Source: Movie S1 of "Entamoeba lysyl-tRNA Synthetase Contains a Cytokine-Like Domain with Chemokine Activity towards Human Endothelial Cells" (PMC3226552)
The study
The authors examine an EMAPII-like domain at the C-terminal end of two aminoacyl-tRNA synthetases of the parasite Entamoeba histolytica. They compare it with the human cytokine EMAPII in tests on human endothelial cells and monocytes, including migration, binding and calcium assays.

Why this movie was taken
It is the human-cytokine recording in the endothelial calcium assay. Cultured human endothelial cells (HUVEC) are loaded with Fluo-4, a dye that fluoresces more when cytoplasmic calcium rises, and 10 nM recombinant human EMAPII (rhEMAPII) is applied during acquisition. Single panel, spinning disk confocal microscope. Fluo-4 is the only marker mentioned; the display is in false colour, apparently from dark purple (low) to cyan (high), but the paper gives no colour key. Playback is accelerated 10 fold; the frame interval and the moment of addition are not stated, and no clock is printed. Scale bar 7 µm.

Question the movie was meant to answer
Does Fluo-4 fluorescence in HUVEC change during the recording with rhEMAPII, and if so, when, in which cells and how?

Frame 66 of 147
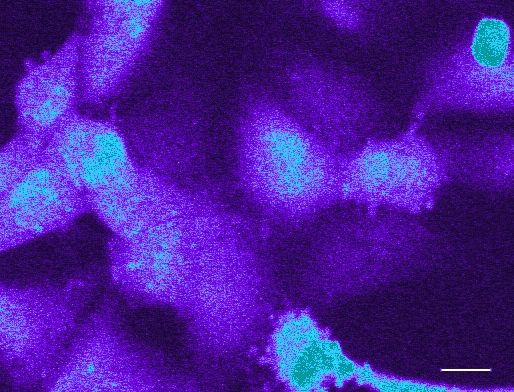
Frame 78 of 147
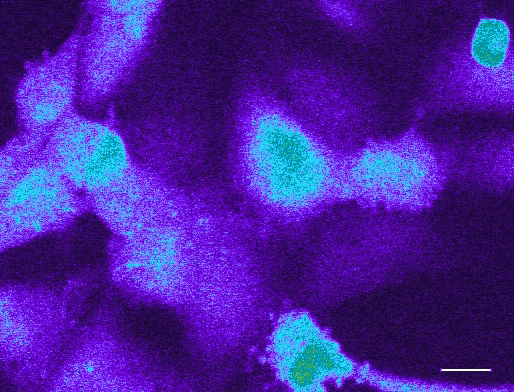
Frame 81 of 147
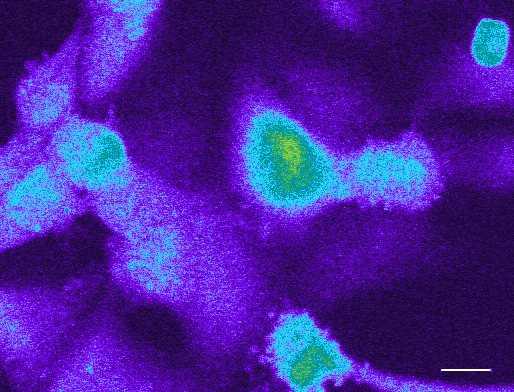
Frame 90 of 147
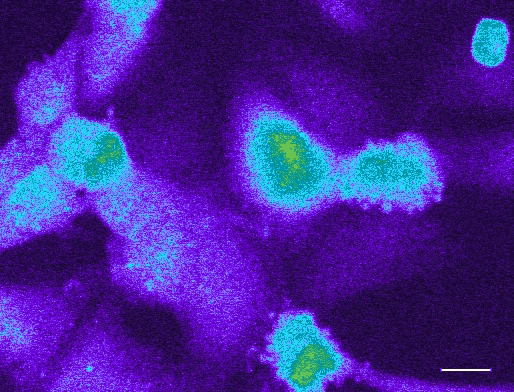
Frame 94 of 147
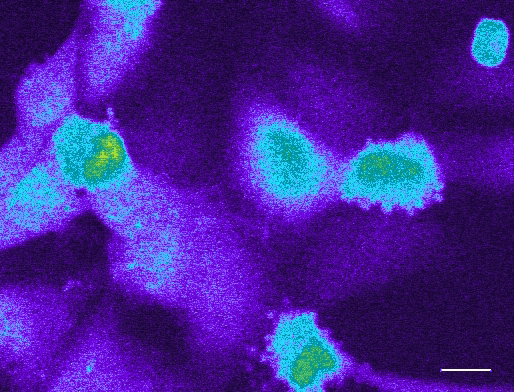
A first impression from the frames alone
Peak order follows cell shape rather than contact: thin regions first, compact rounded cells last and nearly together. Seen: thin or flat regions reach maximum Fluo-4 first (tail about frame 63, flat cell under the bright body about 70). The oval cell follows at about 84 and the tailed cell's thick body at about 88. The tall, sharp-edged knobbly and rounded cells come last, at about 99 and 101. Those last two do not touch, yet they peak within a few frames of each other, while the touching oval and knobbly cells peak about 15 frames apart. Inference: latency may depend on a cell-intrinsic property linked to shape, such as surface-to-volume ratio, store size, receptor exposure or cytoskeletal tension, rather than on signal passed between neighbours. The main rival is a slow upward focal sweep, which would also favour thin structures first and tall ones last. The very large oval, knobbly and rounded rises and the steady dim spread cells argue against focus as the whole cause. The sample is only about six regions.

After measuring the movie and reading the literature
Calcium peaks staggered; shape order fails elsewhere
In one field of human vessel-lining cells the calcium peaks really do arrive one after another with thin regions first, but the shape order is not kept in the sister movie, and seven of eight regions show a first small rise within about seven to ten frames of each other, so shape is not shown to set the delay.

The tests that would settle this cannot be run: there is no cell height, no inert dye, no unstimulated control and no second EMAPII field. One test also went partly against my reading, as given below.

Human endothelial cells loaded with a calcium dye were recorded while the cytokine EMAPII was applied. The first reader saw thin regions peak first and compact cells last, and suggested that shape sets each cell's delay.

The peak times are real, 6 of 6. The tail peaks at frame 64, flat cell 70, oval 84, tailed body 88, knobbly 99 and rounded 101. The green channel gives the same frames, and shifting the boxes moves no peak by more than one frame. Non-responding regions stay within 2.3 units, and a bright reference edge shows no focus trend.

Whether peak order is delay order depends on where the start is placed. By the smallest reliable rise, 7 of 8 regions start within frames 57-64, the rounded cell together with the tail, and start does not follow peak (rho 0.04). Against this, from 10 units upward, or at 30-50% of the rise, the order does follow the peak (rho 0.75-0.92). So the main rise is truly staggered; only its small beginning is shared. That beginning may be a first calcium phase or out-of-plane light; in-plane neighbours are flat.

Shape does not explain the stagger well. Area, width and edge sharpness give rho near 0.1. Elongation gives -0.72, falling to -0.58 (p 0.17) without the tail. In the sister movie, with the amoeba ligand, the compact knobbly cell peaks at 54 alongside the thin spindle, and before a spread cell at 58; yet an oval and a blob are last, so a weak tendency is not excluded. That is 0 of 1 for the full order. Both thin regions here do rise fastest, in seven frames. Contact gives no order either: no sweep crosses the field. The tail and its body differ by over 20 frames across a sharp border and may be two cells.

The best account is ordinary cell-to-cell variation; its cause is untested. Arterial endothelial cells differ in latency and duration. In the nearest paper, HUVEC response time did not depend on architecture with histamine. The source paper states only that calcium was mobilised, and its one calcium plot is of monocytes.

One weak lead: regions dimmer at rest peak earlier (rho 0.83, n=8; 0.75, n=6). It was found after the fact and fades when the two thin regions are dropped (0.66, p 0.16). A jolt at frames 8-9 may mark the addition, by inference.

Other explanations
(1) Shape or surface-to-volume ratio sets the delay of the main rise (reader's idea). For: tail and flat cell first, and half-rise follows peak. Against: flat patch peaks at 86 (though half-risen at 66); compact clustR in S2 peaks at 54 with the spindle; area and width rho about 0.1. About 0.1.
(2) Thickness sets rise SPEED. For: 7 frames in tail and flat cell against 20-44 elsewhere. Against: in S2 compact clustR rises in 8 frames, spindle in 9. About 0.12.
(3) Resting brightness (dye load, resting calcium, or amount of cell in the slice) goes with later peaks: rho 0.83, p 0.01, n=8; 0.75, p 0.08, n=6 in S2. Against: post hoc, several variables tried, non-linear colour; without the tail 0.79 (p 0.04), without tail and flat cell 0.66 (p 0.16). About 0.15, overlapping (2).
(4) Slow focal sweep. For: one slice, one wavelength. Against: corner-body edge sharpness 0.18-0.21 without trend over frames 58-147, drift below 1 px, non-responders flat. About 0.03.
(5) Signal between neighbours. Against: the knobbly cell lies between flat and oval cells in x yet peaks after both; peak against x or y not significant. Not excluded for single pairs. About 0.05.
(6) Tail and tailed body as one cell with two times. Peak steps from 87 to 64-69 over about 10 px, then is near constant for about 100 px: an abutting process of another cell or an isolated compartment, undecided.

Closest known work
PMC4873241 (nearest; opened, passages): histamine on HUVEC as single cells, monolayers and networks. Same: HUVEC calcium, no apparent synchrony between neighbours. Differs: histamine; culture architecture rather than individual cell shape. It reports that response time, rise rate and amplitude did not depend on architecture.
PMC4836367 (opened, passages): acetylcholine in intact arterial endothelium; cells differ significantly in latency and duration, and apparent waves may be sequential activation of cells of differing sensitivity. Differs: tissue, agonist, sensitivity rather than shape.
PMC4387530 (opened): ATP on urothelial monolayers; rapid, slow-rising and non-responding cells under one stimulus. Differs: cell type; no shape test in the parts read.
PMC5908195 (abstract opening only): theory that membrane-to-volume ratio gives size dependence in kinase signalling; not calcium.
Left as new: only the same kind of staggering with EMAPII and EELP.

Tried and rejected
My first claim, that onset is unrelated to peak, was narrowed: it holds only for the smallest rises. Field-wide wave: peak against x or y not significant. Focus sweep: edge and non-responders steady. Colour-inversion artefact: green channel gives the same peaks. In-plane bleed-through as the cause of the rounded cell's early rise: background beside it and the cell below stay within about 1.2 units to frame 74; out-of-plane light not excluded. The bright corner body's rise at 70 is probably the flat cell beneath, not counted. S2 correlations in a check discarded because masks merged neighbours.

